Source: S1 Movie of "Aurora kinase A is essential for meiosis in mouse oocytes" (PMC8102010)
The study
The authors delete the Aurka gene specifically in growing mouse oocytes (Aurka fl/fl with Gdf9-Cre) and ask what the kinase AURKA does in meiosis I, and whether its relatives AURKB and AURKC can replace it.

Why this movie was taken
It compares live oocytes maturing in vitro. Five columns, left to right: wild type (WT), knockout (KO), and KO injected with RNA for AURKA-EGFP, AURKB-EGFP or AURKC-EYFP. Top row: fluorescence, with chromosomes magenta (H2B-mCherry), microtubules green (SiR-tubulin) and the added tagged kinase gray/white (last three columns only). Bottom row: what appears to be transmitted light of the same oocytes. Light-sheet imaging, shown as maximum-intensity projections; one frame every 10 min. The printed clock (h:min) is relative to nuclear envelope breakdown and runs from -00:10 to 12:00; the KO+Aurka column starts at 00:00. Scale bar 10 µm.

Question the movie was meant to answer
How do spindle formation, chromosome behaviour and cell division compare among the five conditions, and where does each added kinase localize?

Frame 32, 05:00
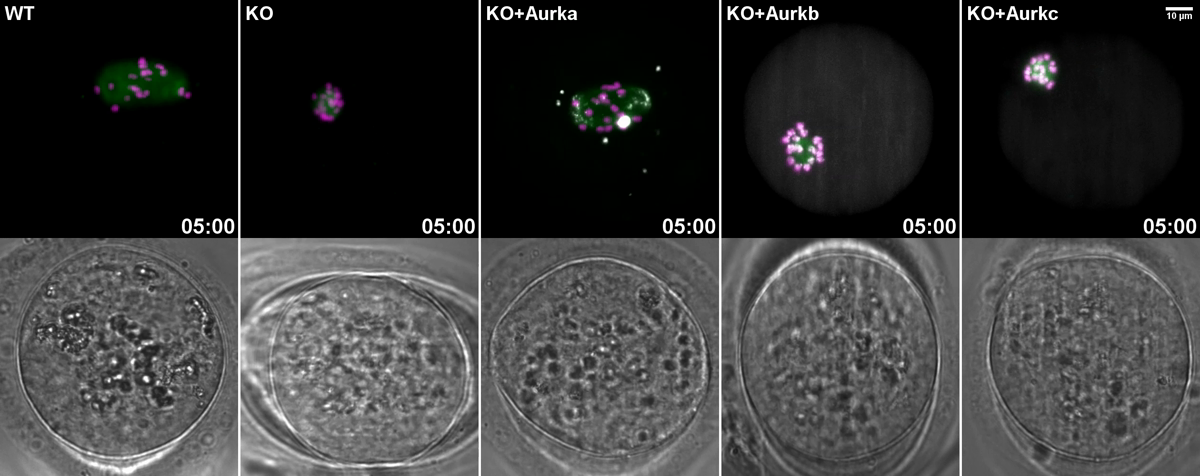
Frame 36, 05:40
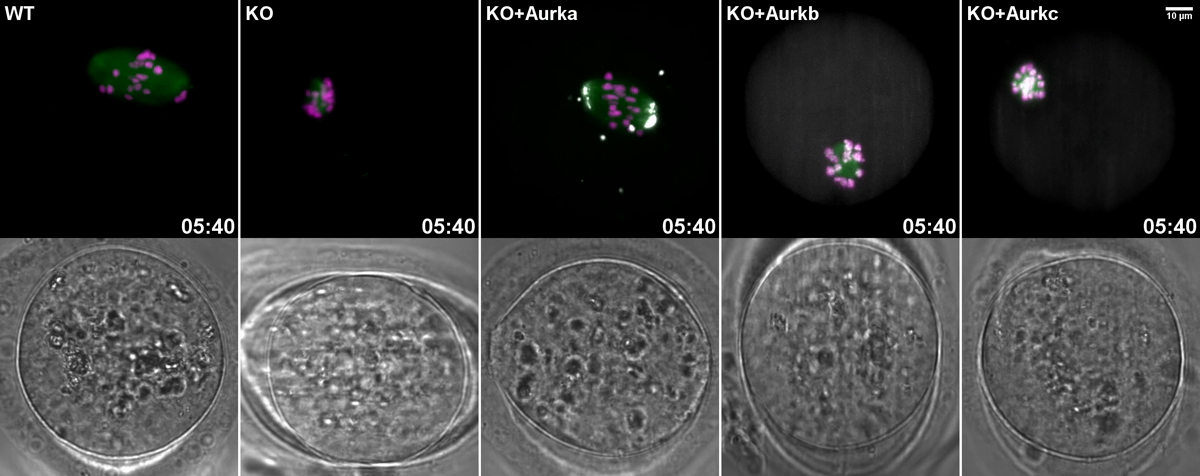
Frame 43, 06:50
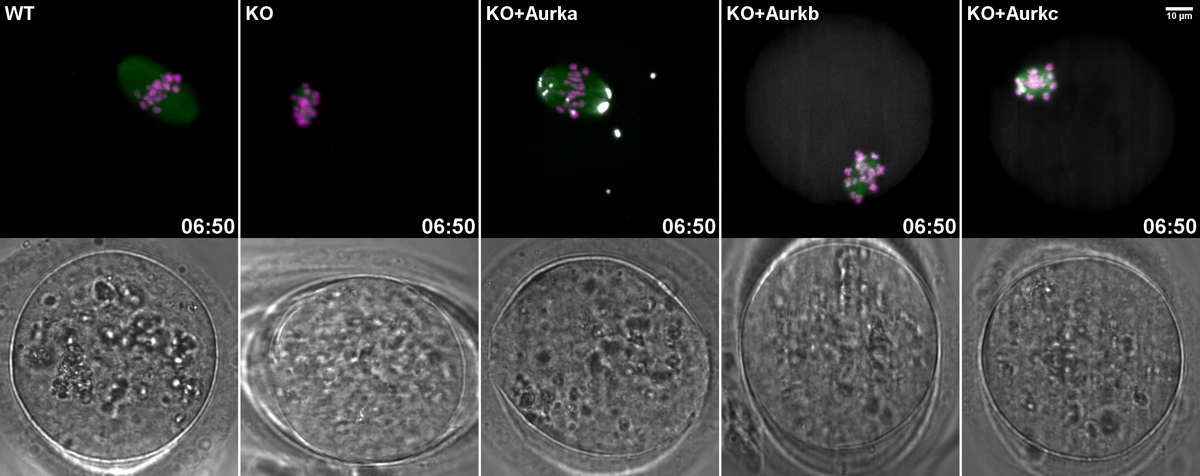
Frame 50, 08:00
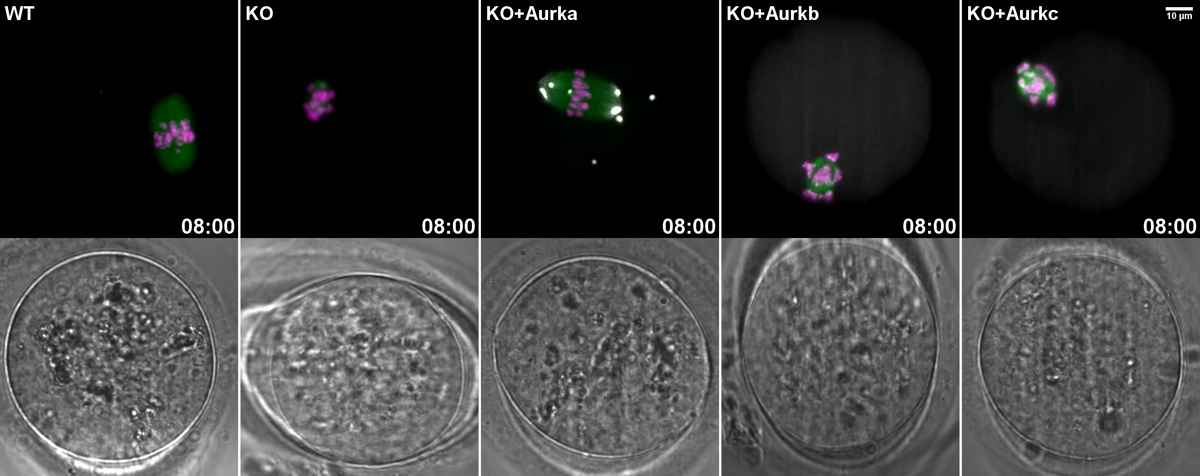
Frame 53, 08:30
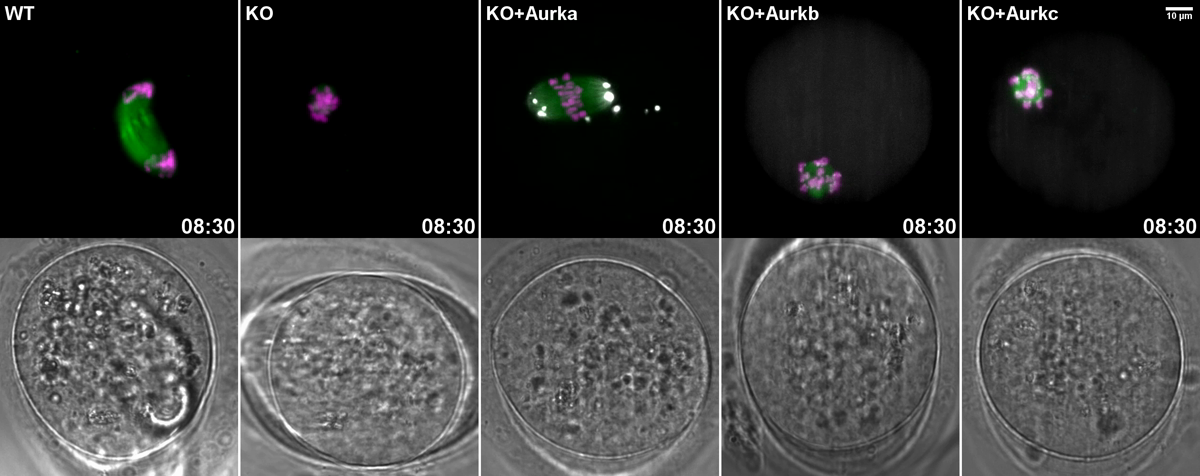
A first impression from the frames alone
All three oocytes without AURKA try to elongate in the same late window, including the uninjected KO. The notes call the KO unit simply compact. In the close-ups it becomes clearly oblong from about 05:40, is two-lobed at 06:20, stays oblong to about 07:20, and rounds up by about 08:30. KO+Aurkb (06:20-07:30) and KO+Aurkc (06:40 and 07:20-07:40) lengthen briefly in the same period. WT elongates at 03:40-04:00 and KO+Aurka at 04:40-05:00. Inference: a delayed, AURKA-independent elongation drive, such as rising CDK1 activity acting through kinesin-5, may persist, and what is lost may be the ability to hold two poles. This also means the brief lengthening in the AURKB and AURKC oocytes cannot be credited to those kinases. Turning of a flattened unit could mimic it, and there is one oocyte per condition.

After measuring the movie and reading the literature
Oocytes lacking AURKA can briefly elongate spindles late
In two of three mouse egg cells lacking the kinase AURKA, the small round spindle looked stretched about six hours after the nucleus broke down and then rounded up again; the source paper already plots the late timing and how few keep two poles, and turning of the spindle is not excluded.

A caution comes first. The decisive test, true 3D shape, cannot be run on projected movies, and a wild-type spindle in S2 Movie looks long, round, long and round again simply as its poles turn into line. Apparent elongation that reverses is therefore not proof of a spindle forming and collapsing.

Mouse oocytes stretch a ball of microtubules into a two-poled spindle. The reader saw all three oocytes without AURKA stretch in one late window. I find this clear in two of three. The knockout unit grows from 13.1 to 17.4 µm while narrowing from 11.6 to 9.0 µm, stays oblong from 5:30 to 8:00, and rounds up; its tubulin has two lobes. KO+Aurkb is oblong from 6:20 to 7:50, but its axis swings by about 110 degrees. KO+Aurkc passes the cut-off in five frames, one of them at 4:30, and its length and width do not trade off as stretching predicts. The synchrony statistic (p = 0.013) was chosen after seeing the data.

Among other untreated knockouts one of two repeats it: S3 KO stretches at 5:50-6:50 and is round by 7:00; S2 KO stays round. The total is two of three. Three reversine-treated knockouts stay elongated, but released checkpoint and anaphase confound them. Length and width trade off in both stretching knockouts, which favours real stretching, but the size of the width change overlaps the turning wild type.

The source paper already holds the main result. Fig 4H plots five knockout bipolarization times at about 5.3-7.2 h and nine KO+Aurkb times at about 5.2-8.7 h, against about 3 h in controls; Fig 4I shows 20% and 27% bipolar at metaphase I. The reviewer response reports a check for oscillation, with 73% stable. The printed stills skip the event.

So late bipolarization without AURKA, unimproved by AURKB, is supported by the paper's counts. Denying AURKC any credit is not: those oocytes bipolarize earlier, about 4.7 h, p<0.05. A CDK1 and kinesin-5 drive is untested. A simpler, also untested, cause is slow escape from a monopole made by unfragmented organizing centres, as published after PLK1 inhibition; active PLK1 is low here.

What is left as new is small: a time course for apparent reversal in two oocytes. Measuring 3D shape in the authors' existing stacks would settle it.

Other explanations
1. Turning of an already oblong or flattened unit. For: S2 WT does exactly this; the KO+Aurkb axis swings about 110 deg; KO+Aurkc length and width do not trade off. Against, for KO: roughly steady in-plane axis, slow rise, negative length-width correlation, a similar event in S3 KO. Main cause: about 15% in KO, 30% in KO+Aurkb, 50% in KO+Aurkc.

2. One shared AURKA-independent clock (CDK1 through kinesin-5). For: KO and KO+Aurkb timing. Against: KO+Aurkc oocytes bipolarize earlier (about 3.3-5.5 h, p<0.05 against KO, Fig 4H); only 5 of 10 KO have a plotted time; S2 KO does not elongate. CDK1 and kinesin-5 are untested here; the source finds more KIF11 at KO poles, perhaps less active. About 15%.

3. Cortical contact or migration. S3 KO and KO+Aurkb near the cortex as they lengthen; S1 KO shows no obvious migration. About 10% as the general cause.

4. Threshold, bleaching or repeated frames. KO peak time is stable over three thresholds, no repeated frames. About 3% for KO; more plausible for KO+Aurkc, where frames above 1.4 vary from 4 to 11 with threshold.

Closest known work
PMC8102010 (source, passages and figures opened): same experiment, delayed bipolarization and few bipolar spindles at Met I; no per-oocyte shape trace or pictured reversal.
PMC4501430 (Clift & Schuh, passages opened): nearest outside paper. PLK1 inhibition blocks organizing-centre fragmentation, 95% form transient monopolar spindles, bipolar spindles form late. Differs: those spindles eventually become symmetric bipolar; AURKA not deleted.
PMC12214816 (passages opened): MPS1 inhibition under anaphase block delays bipolarization, by 3D aspect ratio, unlikely through CDK1. Different kinase.
PMC11461192 (passages opened): Aurora knockout combinations; no reversal in what I read.
PMC12457643 (opening only): KIF11 elongates the round oocyte spindle.
Left as new: only the time course of the apparent reversal in 2 oocytes.

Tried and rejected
Chromosome-only AR: rejected, one-sided caps mimic elongation. Adaptive mask on KO+Aurka: captured by AURKA spots, fixed-threshold trace used instead. One common window for all three oocytes: rejected for KO+Aurkc (also 4:30). Length-width trade-off as proof against turning: rejected as decisive, since the S2 WT width ratio overlaps. Reversine oocytes as independent support: confounded. True 3D AR and a kinesin-5 or CDK1 test: not possible from these files.

